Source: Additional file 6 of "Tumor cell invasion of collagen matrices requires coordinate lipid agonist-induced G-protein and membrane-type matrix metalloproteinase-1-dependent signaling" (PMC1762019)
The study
The authors use human tumour cell lines, mainly HT1080 fibrosarcoma cells, to test how the lipid signals LPA and S1P, and matrix metalloproteinases (enzymes that can cut collagen), affect cell movement on flat collagen-coated surfaces and inside three-dimensional collagen gels.

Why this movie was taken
It is the inhibitor-treated member of a pair; the companion movie shows LPA without inhibitor. HT1080 cells are embedded in a 3.75 mg/ml type I collagen gel containing 1 µM LPA, with 5 µM GM6001, a broad synthetic metalloproteinase inhibitor, in the medium. According to the methods, cells stably expressing nuclear GFP (green, marks nuclei for tracking) were mixed 1:1 with non-fluorescent HT1080 cells. Green appears over a grey image that looks like transmitted light. Single panel, 24 h; the paper gives one image every 15 min for this assay, which fits the 97 frames. 20× magnification; no scale bar or clock is visible in the two frames seen.

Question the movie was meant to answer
How do cells embedded in LPA-containing collagen behave, and how far do they move, when metalloproteinases are inhibited?

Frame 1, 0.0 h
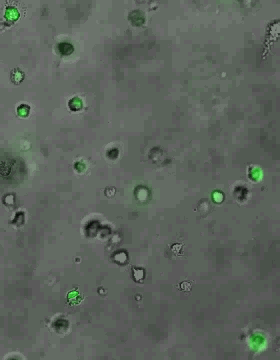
HT1080 fibrosarcoma cells sit singly or in small clusters within a dense type I collagen network, at different depths, which is why some are sharp and others blurred. To travel here, a cell must grip fibrils through integrins, push or pull with actin and myosin, and get its nucleus, its stiffest large part, through the pores. In other work, tumour cells often widen those pores with metalloproteinases, especially membrane-anchored MT1-MMP (PMC6015082), but they can also squeeze through as deformed or rounded, contractile cells if the gaps allow. LPA acts through G-protein-coupled receptors that can drive Rho-dependent contractility and Rac-dependent protrusion. GM6001 binds the catalytic zinc of metalloproteinases, so the experiment asks what LPA-exposed cells can still do without that cutting activity.

At the start most cells are round and compact, with little sign of polarity. Recent suspension in gel could explain this, but in the companion movie without inhibitor several cells are already elongated in the first frame, so the inhibitor may also be acting. A few cells here already engage their surroundings: several have ragged, spiky borders, probably short protrusions or blebs, and one at the edge of the field draws out into a long taper. One GFP cell looks unhealthy, lumpy with its signal in separate patches. Nuclear GFP marks only some cells, consistent with the mixed population, and provides the position to track. One frame cannot show movement or whether the inhibitor is working.

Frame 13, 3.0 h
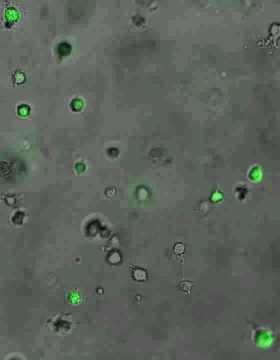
The cells are actively probing the collagen, but most are not travelling through it. Actin-driven protrusion evidently continues with GM6001 present. The tapered cell at the field's edge swings from one extension to another, branching on the way, and by 3 h has pulled back to short, beaded processes. A GFP-positive cell near the opposite corner grows a long tail by 0.8 to 1.5 h and then withdraws it to a stub. An unlabelled cell is drawn out at both ends at 1.2 h and has rounded up again by 1.5 h. By 3 h a fine strand links it to its spiky neighbour; the strand rises from the neighbour at 2.8 h, before the gap is bridged.

Meanwhile most GFP nuclei stay almost in place; the largest shift, in the lower corner, is under half a cell diameter. Thin processes probably enter pores that the nucleus and cell body cannot, so extensions retract without net advance. That would fit a need for collagen cutting, but weak adhesion or slow recovery after embedding could also explain it, and this movie lacks the uninhibited comparison. The lumpy GFP cell, whose signal began in patches, gathers it into one bright, compact mass from about 1.5 h.

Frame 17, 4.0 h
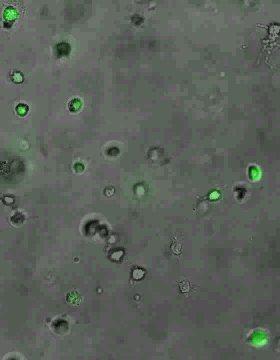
Protrusion and whole-cell advance remain uncoupled. The edge cell, reduced to short beaded processes at 3 h, sends out several long, branching ones from about 3.5 h, yet its body hardly shifts. Its actin machinery can evidently rebuild arms within half an hour, so lack of protrusion is not what holds it. The unlabelled pair lose their link: the strand lets go near the upper cell, stays on the lower one, then disappears by 4 h. The lower cell therefore probably made it, though its recoil moves neither body far. Nearby, one cell tapers, turns ragged and rounds up within 45 min, while its neighbour elongates.

Most GFP nuclei still hold position; the lower-corner one moves again by less than a cell diameter. The lumpy GFP cell suddenly fails: its signal is steady until 3 h, spreads over the whole knobbly body at 3.2 h, and falls to about 40% by 4 h as it breaks into speckles. The cell's outline stays sharp, so a focus change is unlikely, and nuclear envelope breakdown in mitosis should spread the GFP rather than remove it. GFP is probably leaking through a failing membrane, as in injury or early death.

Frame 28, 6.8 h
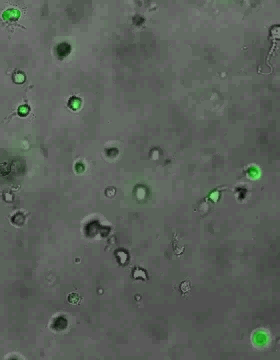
The cells keep building protrusions and some now hold them longer, yet the bodies still gain almost no ground. The edge cell gathers its several branches into one main, hooked process that lasts from about 4.5 h. The GFP cell touching an unlabelled neighbour becomes wedge-shaped by 4.5 h and keeps an arm out for more than two hours. Its body is pulled into corners, but the nuclear GFP stays nearly round and goes nowhere, so the arm's pull is not visibly reaching the nucleus. Polarity and some hold on fibrils therefore seem possible with GM6001, though whether weak traction or uncut pores limits the nucleus is open.

One nucleus does change shape. In the GFP cell in the opposite upper corner, the signal becomes bean-shaped, about twice as long as wide by 6.8 h, with its notch facing thin arms that come and go. It still does not advance, so deformation alone does not free it.

The upper unlabelled cell of the former pair keeps an arm from about 4 to 6.5 h. Elsewhere probing is briefer: a round GFP cell sends out a process at 5 h, withdraws it by 5.5 h, then extends others in new directions. The lower-corner cell makes and loses a short protrusion without net gain.

The speckled GFP cell is down to about a seventh of its signal, becomes more compact and does not divide, making mitosis less likely than injury or early death.

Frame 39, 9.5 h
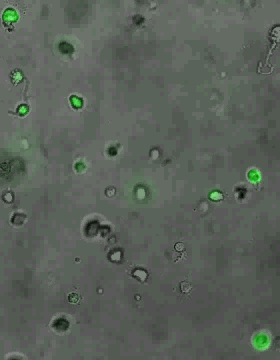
Protrusion and body movement stay uncoupled, even where arms last for hours. The lower of two neighbouring GFP cells extends a process about two cell diameters long by 7.2 h, and it then remains beside the upper cell. Yet the two nuclei come no closer, and its other arms shorten or vanish. The process may be holding collagen or the neighbour, but any pull is too weak to move either body through the matrix. The edge cell likewise only reshapes its hook, doubling the tip back alongside the shaft by about 8 h and then shortening it.

The wedge-shaped GFP cell becomes oval by about 7.2 h and has lost its arm by 7.8 h, almost in place. An arm held for three hours and then dropped without advance suggests that unstable grip and nuclear confinement could both contribute.

In the isolated GFP cell beside the pair, the nuclear signal lengthens from about 8 h to roughly 1.5 times its width by 9.2 to 9.5 h as short spikes come and go, so its cytoskeleton may be deforming the nucleus, although rotation could look similar. The speckled cell stays dim and compact, which still favours injury or death.

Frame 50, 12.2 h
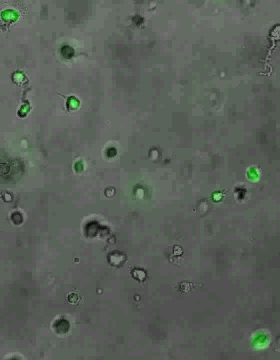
The cells still build and discard arms without carrying their bodies along, and the paired GFP cells show where the movement stalls. The lower cell keeps its long process beside the upper one and adds a side arm at about 10.5 h, which is pulled back at 11.2 h, out again at 11.5 h and gone by 11.8 h. From 11.8 to 12.2 h its body is drawn out toward the long process. The nuclear GFP stays round and shifts only about a quarter of a cell diameter toward the process's base, and the nuclei are no closer. The body can therefore be stretched while the nucleus is barely moved or squeezed: either little force reaches it, or the collagen in front holds it. The process is now kinked, suggesting either slack or a winding path between fibrils, so strong steady traction is doubtful.

The isolated GFP cell beside this pair puts out thin spikes from 11 h, on opposite sides by 11.8 h, and shifts less than a cell diameter. Competing pulls probably cancel there. The former wedge cell rounds up with short spikes, again in place, keeping unstable grip alongside pore confinement as a plausible limit.

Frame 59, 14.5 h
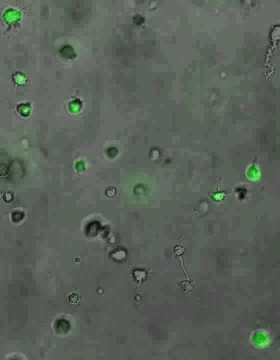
The cells can drop a long-held arm quickly and start again elsewhere, still without advancing. The lower paired GFP cell loses the process it had kept since about 7 h: it still spans most of the gap at 12.5 h, is a stub by 13 h and has gone by 13.5 h. Its drawn-out body has already rounded by 12.5 h, before the arm is gone, so the stretch was reversible and tension probably fell first. If the arm's tip let go under tension, the pull was too weak to bring the bodies closer. A new arm, pointing another way, appears at 14 h and is lost by 14.5 h.

An unlabelled pair becomes linked by a strand by about 14.5 h. It comes from the upper cell, whose process is still short of the lower one at 14 h, while the lower cell sends its own thin process the other way. The former wedge cell turns star-shaped by 14.5 h, but its nuclear GFP stays compact and nearly round. Its corners are therefore cell body and cytoplasm, again with no sign that the nucleus is being stretched.

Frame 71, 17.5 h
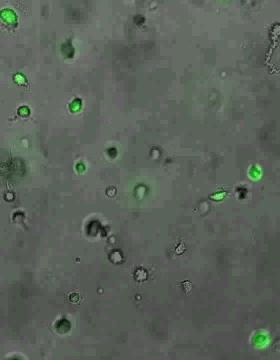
The cells keep restarting protrusion in new directions, but each attempt ends before it moves the body. The unlabelled pair's strand has let go of the lower cell by 15 h and is withdrawn by 15.5 h, when the lower cell's far process has gone too. Neither body is drawn closer, so the strand either carried little force or was pulling against well-held bodies. The upper cell then extends sideways by 16 h, rounds up by 17 h and tapers again by 17.5 h. The lower paired GFP cell probes more broadly, sending out several branched arms by 17 h, then losing most of them within half an hour.

The former wedge cell reshapes from star to spindle by 16.5 h. Its body becomes more than twice as long as wide, but its nuclear GFP lengthens only slightly, so most of the stretch is in the cytoplasm. The GFP cell in the opposite upper corner behaves differently: its nuclear signal is about 1.7 times as long as wide at 17 h and nearly round by 17.2 h, so the nucleus can be deformed, or turned, and recover within minutes. Deformation without advance fits confinement in uncut pores, but the short-lived arms still leave weak grip possible.

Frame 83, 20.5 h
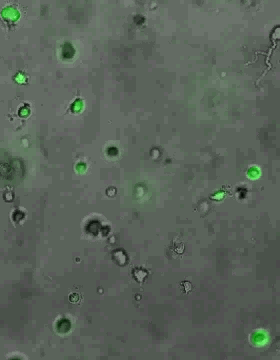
Late in the movie, the cells still invest in long arms without moving their bodies, so exhaustion does not explain their poor travel. The round GFP cell near the former wedge cell extends one process by 18 h, lengthens it through about 19.5 h, then loses it by 20 h. Its GFP signal stays round and almost in place throughout. Little force therefore seems to reach this nucleus, which fits weak or poorly transmitted traction better than a nucleus jammed while being pulled into a pore.

The edge cell keeps its broad, forked form until about 19 h, then replaces it with thin, sharply kinked branches by 20 to 20.5 h. These tips are probably threading existing gaps between uncut fibrils. The lower paired GFP cell makes a brief spike at 18.5 h and several branched arms by 20.5 h, while its neighbour stays star-shaped. Confinement may still limit other cells, but this movie alone cannot separate it from weak grip.

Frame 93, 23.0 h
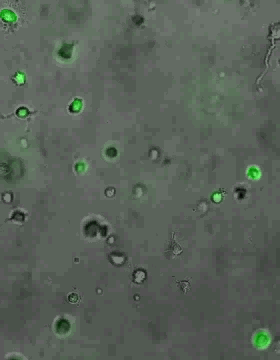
The cells are still cycling between protrusion and retraction, with little net travel after 23 h. The lower paired GFP cell loses its branched arms, is smooth and round by 21.8 h, then sends out a new process at 22.5 h and has arms on opposite sides by 23 h. Opposing pulls might hold it now, but it hardly moved while armless either, so balanced traction cannot be the whole explanation; the surrounding collagen probably cages the body too.

The former wedge cell rounds up between 21.8 and 22.2 h, ending a spindle shape it had mostly kept since about 16.5 h, apart from a brief rounding near 19.8 h. The stretched body recoils while the nuclear GFP, only slightly elongated before, becomes round, so the elongation was reversible and probably depended on cytoskeletal force or adhesion. Early mitotic rounding is possible, but no division is seen.

The edge cell drops its side branch by 21.8 h yet keeps one long arm. Of the unlabelled pair, the lower cell extends and loses a process by 22.2 h, and the upper one has a new arm by 23 h.

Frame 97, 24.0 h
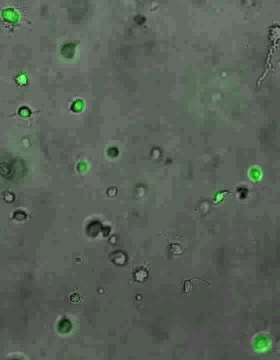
The cells end the movie as they spent it, remaking protrusions around bodies that barely move. The lower paired GFP cell still has its long outer arm at 23.2 h, loses it by 23.5 h and grows a short spike on that side by 24 h. Its body stays put although one of two opposing arms has gone, again favouring caging or weak grip over balanced pulling.

The former wedge cell lengthens from 23.5 h toward a new process while its nuclear GFP stays nearly round, so its rounding was probably a retraction phase rather than mitosis, and the new stretch again leaves the nucleus behind. In the unlabelled pair, the lower cell has two thin strands at 23.5 h and keeps only a long, curved one by 24 h, while the upper swaps its thick arm for a thin strand.

Protrusion thus persists for 24 h with GM6001 and LPA, but travel does not follow: every GFP cell tracked ends well under one cell diameter from its start. In the companion without inhibitor, an unlabelled cell feeds its whole body along its leading process within about 10 h. Uncut pores are therefore the likely cause here, with unstable adhesion possible.

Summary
HT1080 cells move through dense collagen by extending actin-driven protrusions, gripping fibrils, pulling, and passing the body and nucleus through the pores. Here, with LPA and GM6001, the first step continued for 24 h but the body did not follow. Most cells began round. By 3–4 h, several were growing and withdrawing processes, some within half an hour. Longer arms followed: the lower paired GFP cell kept one from about 7 h until 12.5–13 h. Cell bodies stretched toward such arms, as in that cell at 12.2 h and in the former wedge cell, which was mostly a spindle from about 16.5 to 21.8 h and lengthened again from 23.5 h. Their nuclear GFP stayed nearly round and almost in place. Nuclei clearly changed shape only in a few cells, such as the one in the opposite upper corner, and those did not advance either. The motility machinery was therefore active but yielded no travel, probably because uncut pores cage the nucleus and body, with weak or unstable grip possibly contributing.

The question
Most cells keep probing and changing shape but hardly migrate: the eight GFP cells that could be followed throughout end less than half a cell diameter from where they began, and none strays much further in between. Comparing 0 and 24 h shows this best, and the 6.8, 12.2 and 20.5 h frames show that arms came and went meanwhile. The movie answers clearly how cells behave, and partly how far they move: there is no scale bar, and movement in depth is poorly tracked.

The companions help with cause. With LPA alone in the same gel, unlabelled cells become long spindles and one carries its body several cell diameters, although some GFP cells there also stay put. On flat collagen with GM6001, cells travel freely, so the inhibitor does not simply stop motility or adhesion; the block appears in three dimensions. That favours pore confinement over poor grip, though grip inside a gel may differ. In other work, HT1080 cells with GM6001 can still squeeze through small collagen pores by deforming their nuclei, but net progress falls as pores shrink (PMC6627020). Such squeezing did not visibly rescue travel here.

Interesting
The edge cell repeatedly extends on the same side, at 6.8, 12.2, 20.5 and 24 h, despite pulling back at 3 h. It may reuse a fibril track or gap, or keep a stable internal polarity. I am moderately sure of the pattern, but it is one cell. Imaging collagen by reflection alongside labelled actin would test this.

Activity and health are uneven. Some cells probe throughout, while others stay round, including small bodies that may be remnants rather than cells. One lumpy GFP cell lost about 60% of its signal between 3 and 4 h and never recovered, probably by membrane failure and death. I am fairly confident of the loss, less of the cause; z-stacks with a viability dye would help.

Some nuclei brighten while others do not: the upper paired cell's GFP signal roughly triples over 24 h, whereas its lower partner and the former wedge cell change little. Rising reporter expression or a move in depth could do this; z-stacks would separate them.

I saw no clear division in 24 h, although HT1080 cells often divide about daily in culture. On flat collagen with GM6001, rounded paired cells that look like dividing ones do appear, so the inhibitor alone is probably not the reason. Confinement or recovery from embedding might slow the cycle. My confidence is low with so few cells; a cell-cycle reporter, with and without inhibitor and in looser gels, would test it.

